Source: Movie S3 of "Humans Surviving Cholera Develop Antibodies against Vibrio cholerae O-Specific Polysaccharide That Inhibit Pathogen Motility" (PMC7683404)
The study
The authors take antibodies from people in Bangladesh recovering from cholera, mix them with V. cholerae, and examine the bacteria by high-speed video microscopy. V. cholerae has a single polar flagellum sheathed in lipopolysaccharide that displays O-specific polysaccharide (OSP).

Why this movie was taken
It is the anti-OSP condition in a set of three; the others are buffer (PBS) alone and an antibody against flagellin A. Wild-type V. cholerae O1 Ogawa, strain O395 (OD600 of 0.1), was incubated for 5 min with 0.25 µM A4, a human monoclonal IgG with low affinity for OSP. Single panel, no fluorescent marker: the methods describe dark-field imaging with a 40x objective, so bacteria appear bright on black. Exposure was 400 ms per frame, 100 frames, with a stated readout time of 111.72 ms, played at 1/30 s per frame; the clip is looped. With this exposure, the authors score lines as motile bacteria and dots as nonmotile. No clock or scale bar is shown.

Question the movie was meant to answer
How do individual bacteria move, if at all, after incubation with this anti-OSP antibody?

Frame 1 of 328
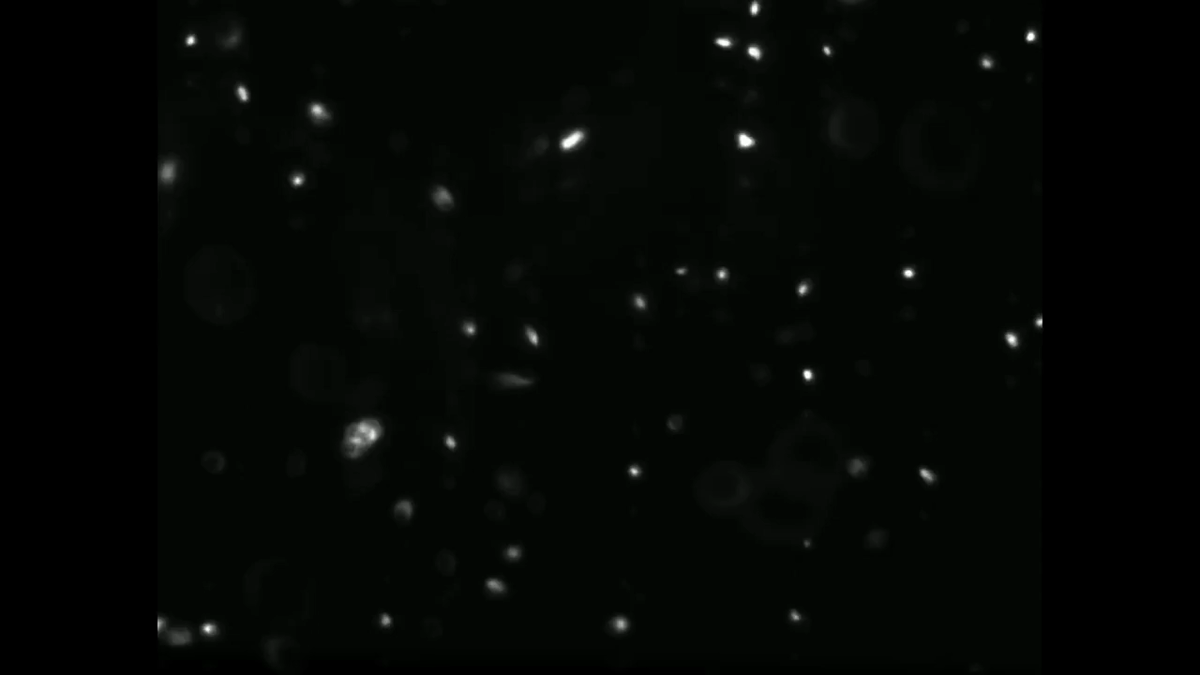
Most of these *Vibrio cholerae* are already not swimming, five minutes after meeting the anti-OSP antibody A4. Each cell is a curved rod driven by one polar flagellum, which is turned by a motor powered by sodium ions flowing into the cell. In other work, O395-derived cells average 94 µm/s in buffer (PMC8478464), so a free swimmer should draw a track many body lengths long during one 400 ms exposure. Here nearly every bacterium leaves a compact dot or short ellipse, about what a rod lying flat or tilted would give while staying in place; the large, faint rings are probably cells or specks out of focus.

The flagellum is sheathed in outer membrane, so OSP covers both the cell body and the propeller. A bivalent IgG could therefore crosslink sheath to sheath or sheath to body and hinder rotation, or join neighbouring cells. In other work, single-armed Fab fragments of anti-O-antigen antibodies did not inhibit motility (PMC8092325), so crosslinking matters, but direct observation under another anti-OSP antibody found arrested rotation without a tethered flagellum (PMC12505965). The cells here are mostly single and well separated, so clumping alone cannot explain the lack of tracks. One lumpy, multi-spot aggregate may be agglutinated bacteria, and one faint, short streak may be a slowly moving or defocused cell.

One frame cannot separate stalled motors from restrained flagella, or show whether cells wobble or drift. The companion PBS movie shows several long tracks in nearly every exposure, but also many dots, so some of these passive cells would be passive without A4.

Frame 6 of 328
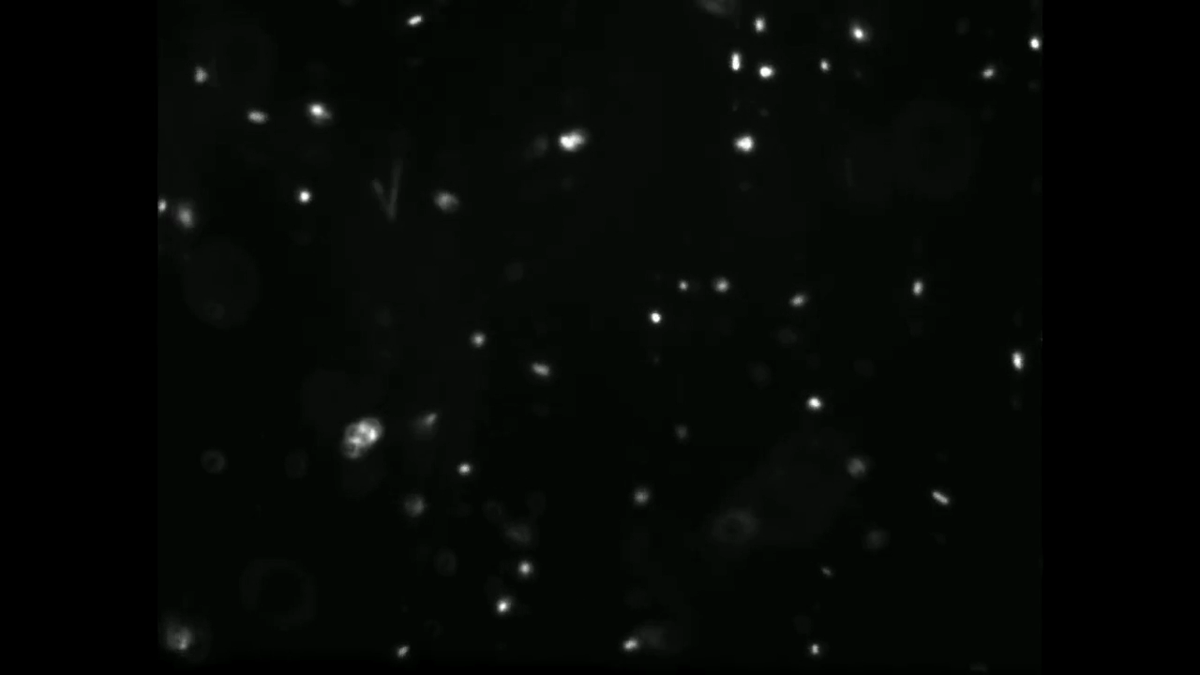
Most bacteria remain without propulsion, but a minority still swim, so A4 has not stopped every motor. Over about 3 s, most dots shift in nearly the same direction, which is passive drift in the fluid rather than swimming. The aggregate and several single cells hold position, probably stuck to the glass. Many drifting rods also turn, some from end to side, as expected for Brownian rotation, though weak flagellar torque could contribute.

A few cells draw longer, faint tracks. One makes a long line, and three exposures later a V appears further against the drift, with blurred marks in between, so this is probably one swimmer dipping in and out of focus. The V is a sharp turn within a single exposure, possibly a reversal followed by the roughly right-angled flick known in this strain (PMC8478464). The short streak noted earlier moves several cell lengths across the drift, until it lies beside the aggregate; flow does not carry its neighbours that way, so it is propelled, but slowly.

Such escapees fit incomplete or uneven crosslinking between cells. Low affinity alone is a weaker explanation, because low-affinity antibodies to this antigen stopped motility about as well as high-affinity ones (PMC8092325). The movie cannot tell which applies.

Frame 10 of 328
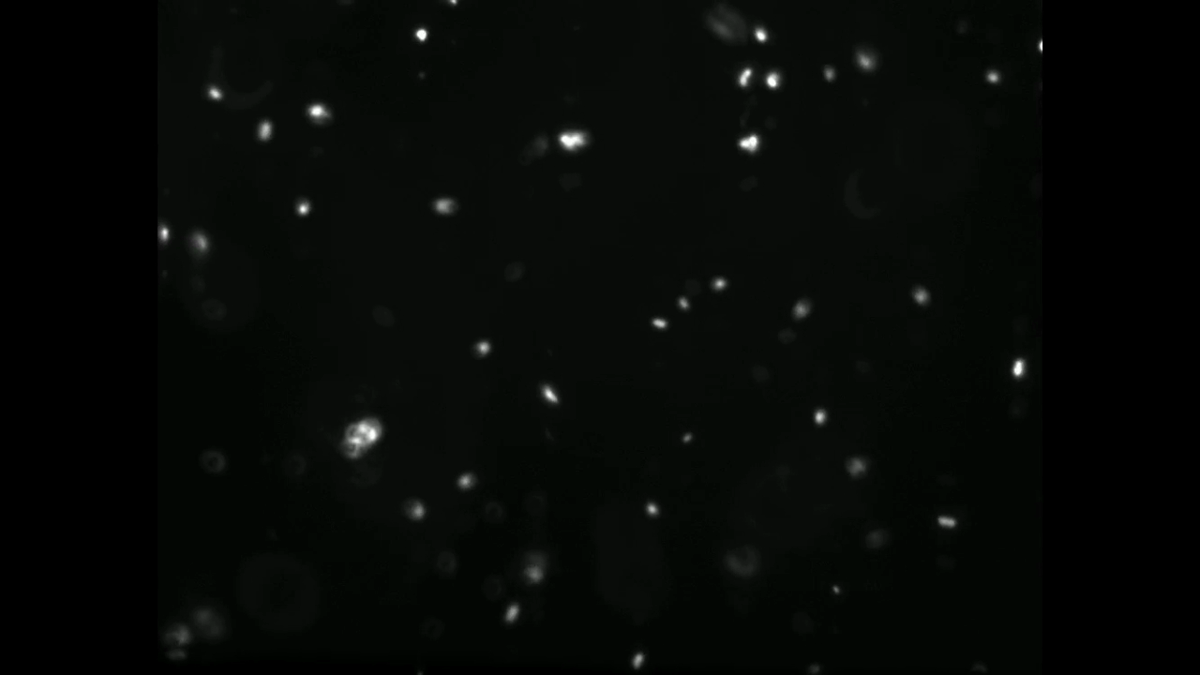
Most A4-treated cells are still carried rather than propelled: over about 2 s, many move only a body length or two in a shared direction. Their unequal speeds fit a flow that is slower near the glass, while the aggregate and a few bright cells beside the drifters stay put, probably stuck.

A rod near the centre of the field argues against steady motor-driven spinning. It swings from nearly crosswise to nearly in line with the drift, then turns partly back while advancing no faster than its neighbours. Such back-and-forth turning fits Brownian rotation, though an intermittent flagellar push remains possible.

Propulsion survives in a minority. After the V-shaped track, a long curved track appears close by in the next exposure, probably the same swimmer, and then no track remains there, so it likely left the focal plane. The slow swimmer beside the aggregate also vanishes within one frame, faster than its earlier creep, by swimming off or leaving focus; nothing suggests that the aggregate caught it.

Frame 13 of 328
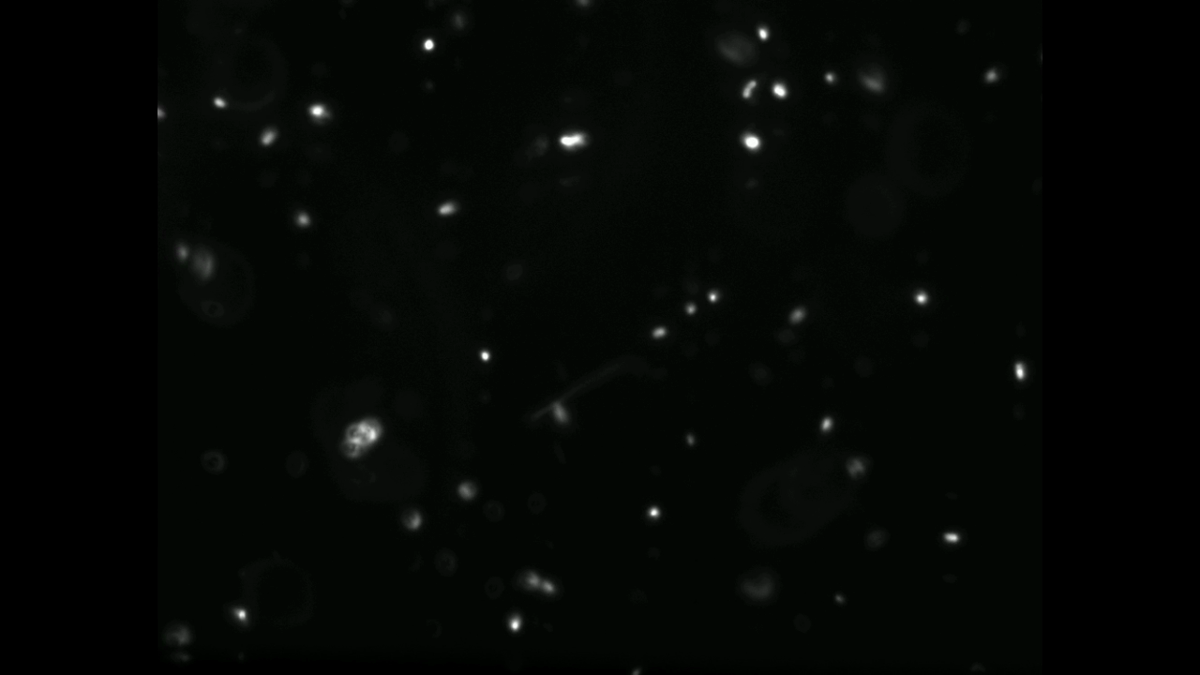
At least one A4-treated cell swims fast and steers, while most of its neighbours only drift. Over about 1.5 s, a defocused swimmer probably enters the focal plane, leaves a nearly straight track, then in the next exposure draws a long curved one that starts where the first ended and runs in a new direction, past a drifting rod. The curved track spans roughly six to eight apparent cell lengths in 400 ms. If a cell is 2–3 µm long, that means about 30–60 µm/s, below the 94 µm/s average reported for this strain in buffer (PMC8478464) but near the 62 µm/s of another study's controls (PMC8092325). It is also as long as the longer tracks in the companion PBS movie, so this flagellum and its motor are probably hardly impaired. A second faint track near the field edge suggests another swimmer.

Full-speed swimmers beside passive cells hint at uneven, perhaps near all-or-none arrest between cells. Such binary arrest, with survivors swimming at normal speed, has been measured for related anti-O-antigen antibodies (PMC8092325), though untreated nonmotile cells contribute to the same mix. One drifting blur resolves into two adjoining spots, probably a doublet turning into view. It could be a dividing pair or two cells joined by antibody; the frames cannot tell.

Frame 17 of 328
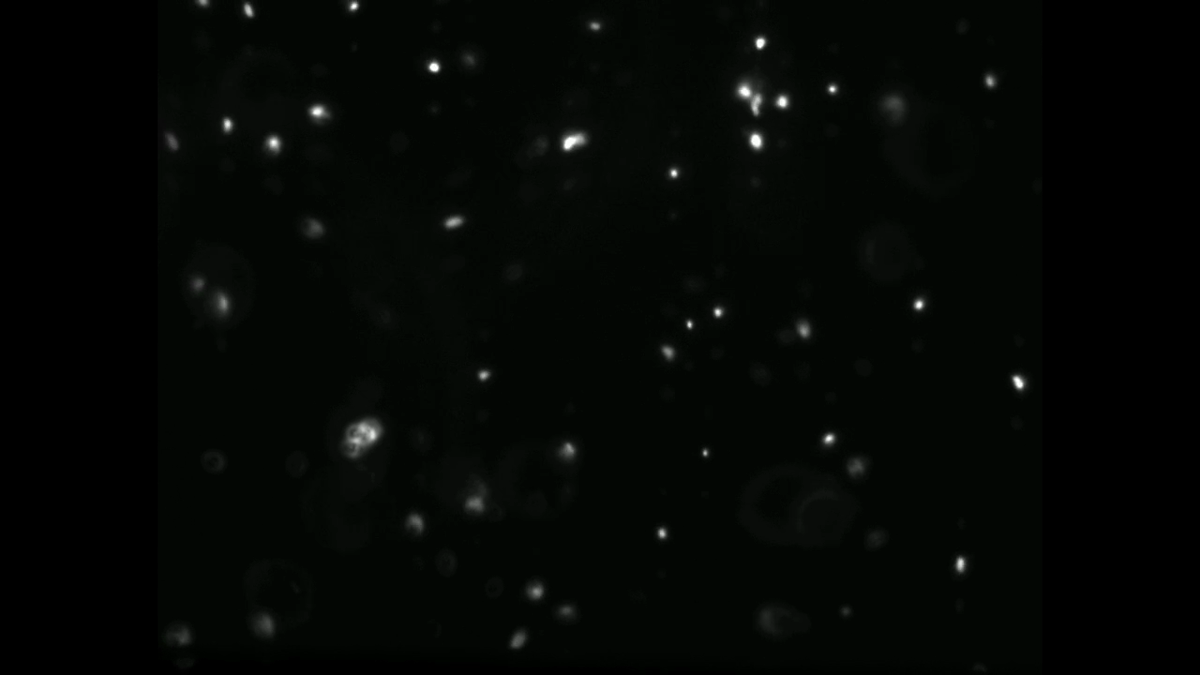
At least one A4-treated cell stops swimming and starts drifting. It appears as a comet: a tail several cell lengths long ending in a bright head, so it swam in and then sat still within one exposure. A broad, defocused track seen before it is probably the same cell coming up into focus, although an exposure is missing between the two. In both following exposures a compact dot lies where the head was, shifting only about as far as its passive neighbours. Because it still moves with the fluid, firm sticking to the glass does not explain this stop, and no cell touches it.

Its motor may have paused, or A4 may have linked its OSP-coated sheath to itself or the cell body. Untreated *V. cholerae* slow down during runs but were not seen to stop (PMC8478464), whereas another anti-OSP antibody arrests flagellar rotation briefly or for good (PMC12505965), so this may be A4 acting on a lone cell. My near all-or-none idea still fits, if single cells flip from one state to the other.

Elsewhere, another swimmer leaves a curved track, then a faint forked one that suggests a sharp turn, and is gone by the next exposure. A drifting blur comes into focus beside a curved rod that is also drifting, but more slowly, so flow alone can bring them together; antibody linkage would require them to stay joined.

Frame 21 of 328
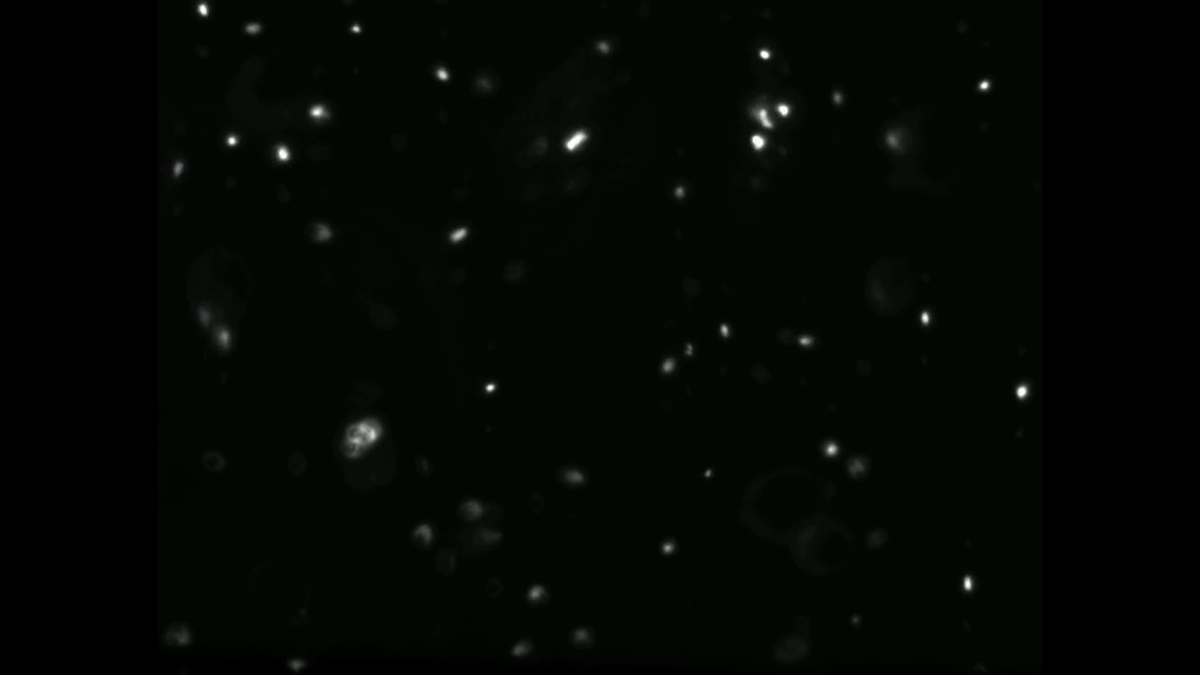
A4 leaves at least one motor pushing for a sustained run while most of the bacteria drift passively. A faint, defocused swimmer leaves successive tracks against the shared drift, covering several cell lengths per exposure over about 2 s. Drift cannot produce this, so its flagellum is probably turning freely. Its tracks broaden and fade as it leaves focus, so focal depth hides some swimmers and my counts of them are minimums. By contrast, the cell that stopped after its comet-shaped track stays a compact dot moving at drift speed, so its arrest now outlasts a momentary pause.

The cell that came into focus beside the curved rod now blurs again while the rod stays sharp. Their depths differ, which favours a chance pass over tight antibody linkage, although they still overlap.

A small body switches repeatedly between a dot and a two-lobed shape while only drifting. This fits a short rod or doublet tumbling by Brownian rotation; weak flagellar torque is possible. A bright rod nearby holds its place but changes from bent to straight, so it is probably attached at one point and free to pivot.

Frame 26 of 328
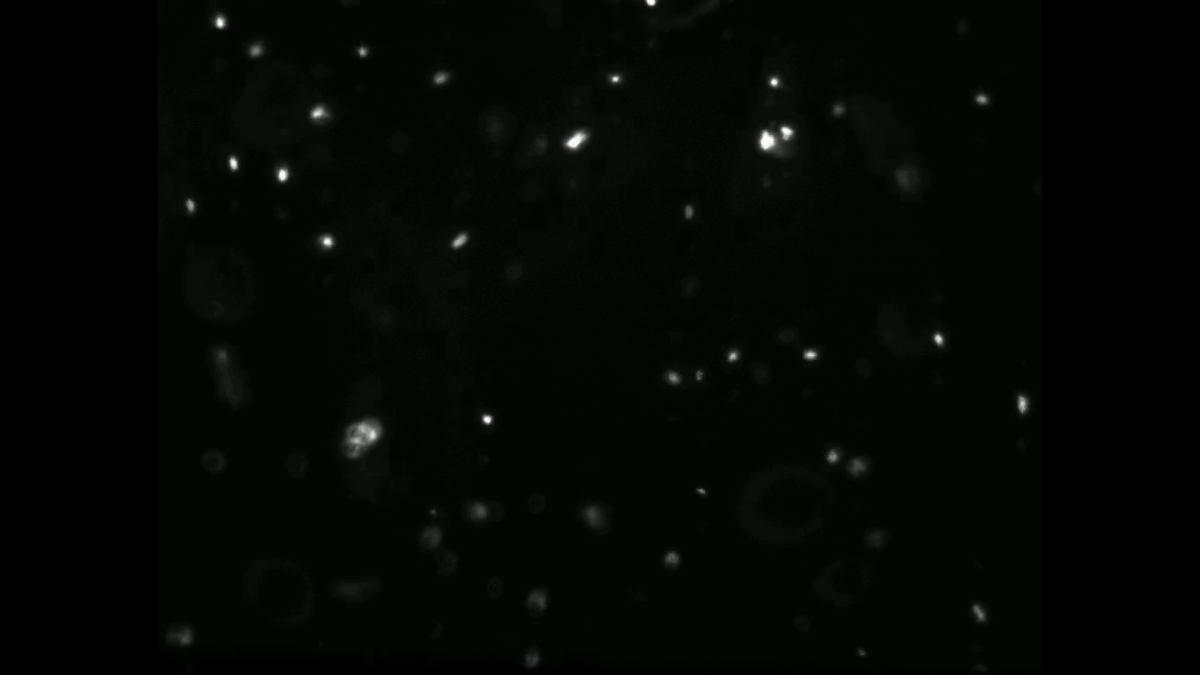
Passive transport still dominates, and it now brings nonpropelled cells together. Over about 3 s the curved rod and a bright neighbour drift toward a third cell that nearly holds its place, until the rod's image merges with it. That third cell is probably held at the glass. Flow is enough to explain this meeting. A4 could then crosslink OSP between touching cells, but the neighbour is still creeping along and overlapping images do not prove contact, so agglutination is not shown.

A few flagella still drive swimming. The cell that was moving against the drift probably accounts for a curved track at the field edge one exposure later, then it is gone. By the end another arc crosses that edge, and a broad, faint band several cell lengths long appears beside a blurred drifter, probably a swimmer well out of focus.

The two-lobed body and several rods keep changing orientation without outrunning the flow, again consistent with Brownian turning.

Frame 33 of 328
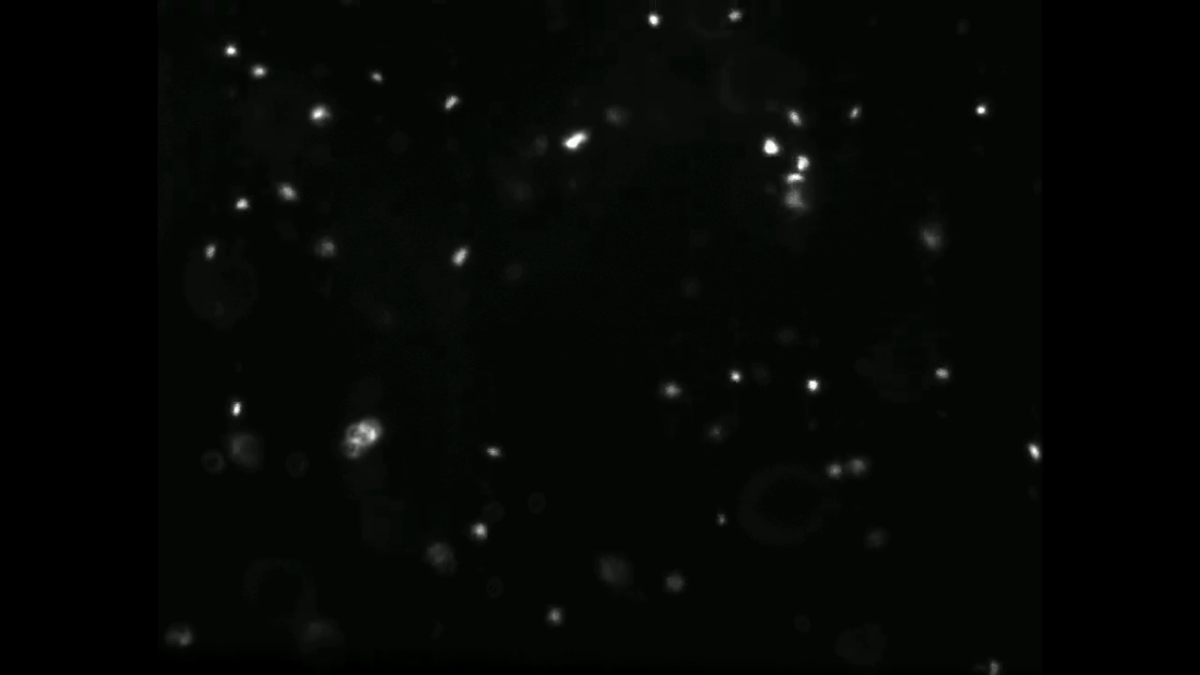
The meeting at the stuck cell mostly comes apart, so flow brought these bacteria together without A4 visibly holding them. Over roughly 4 s the bright neighbour slides past the anchored cell, which moves far less than the drift, and a curved, bar-like body with a blurred companion emerges downstream. If that pair is the curved rod and the blurred cell seen earlier, their continued shared travel weakens my chance-pass reading. Crosslinked OSP or incomplete division could join them, as could the same flow carrying both.

Two flagella still push cells against the drift, but not at a steady rate. The broad band beside the blurred drifter sharpens into a thin track, then shorter marks, before fading, which supports my guess that it was a defocused swimmer. Near the opposite edge, another swimmer's tracks shorten to a dot; the cell then moves back with the flow and blurs. Its motor may have slowed, or its sheath become restrained, but a reversal or turn into depth could look similar.

The earlier swimmer that stopped in a comet-shaped track never leaves another. It drifts with the flow until it is lost near the end, nearly 9 s after stopping, so that arrest was lasting rather than a brief pause.

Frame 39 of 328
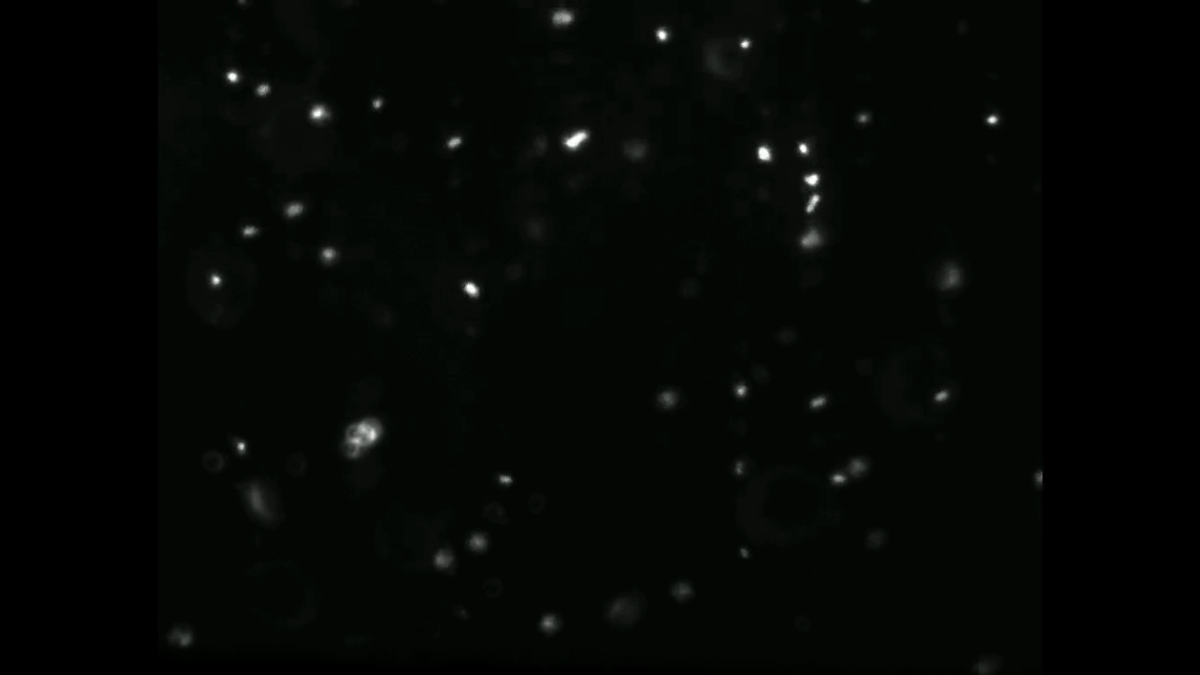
Flow and Brownian turning account for nearly everything these A4-treated cells do over about 3 s; no sharp swimming track appears. One broad, defocused mark pushes in over the downstream edge against the drift and withdraws again, probably a swimmer, so swimming has not ended; earlier swimmers also came and went through a shallow focal plane.

The curved rod and its blurred companion steadily draw apart along the drift, with the companion moving faster. This argues against a tight antibody link and restores my chance-pass reading. The bright neighbour lags behind the rod, while another cell closes in on it from upstream, so cells travelling at different speeds are being spread and gathered. Unequal heights above the glass probably explain this. The cell I called stuck creeps slightly while the aggregate stays put, so it is at most loosely held.

The curved rod turns from crosswise to nearly along the drift and looks two-lobed, yet its halves remain together. It may be a cell nearing division or an antibody-joined pair. Brownian rotation or shear could turn it this slowly.

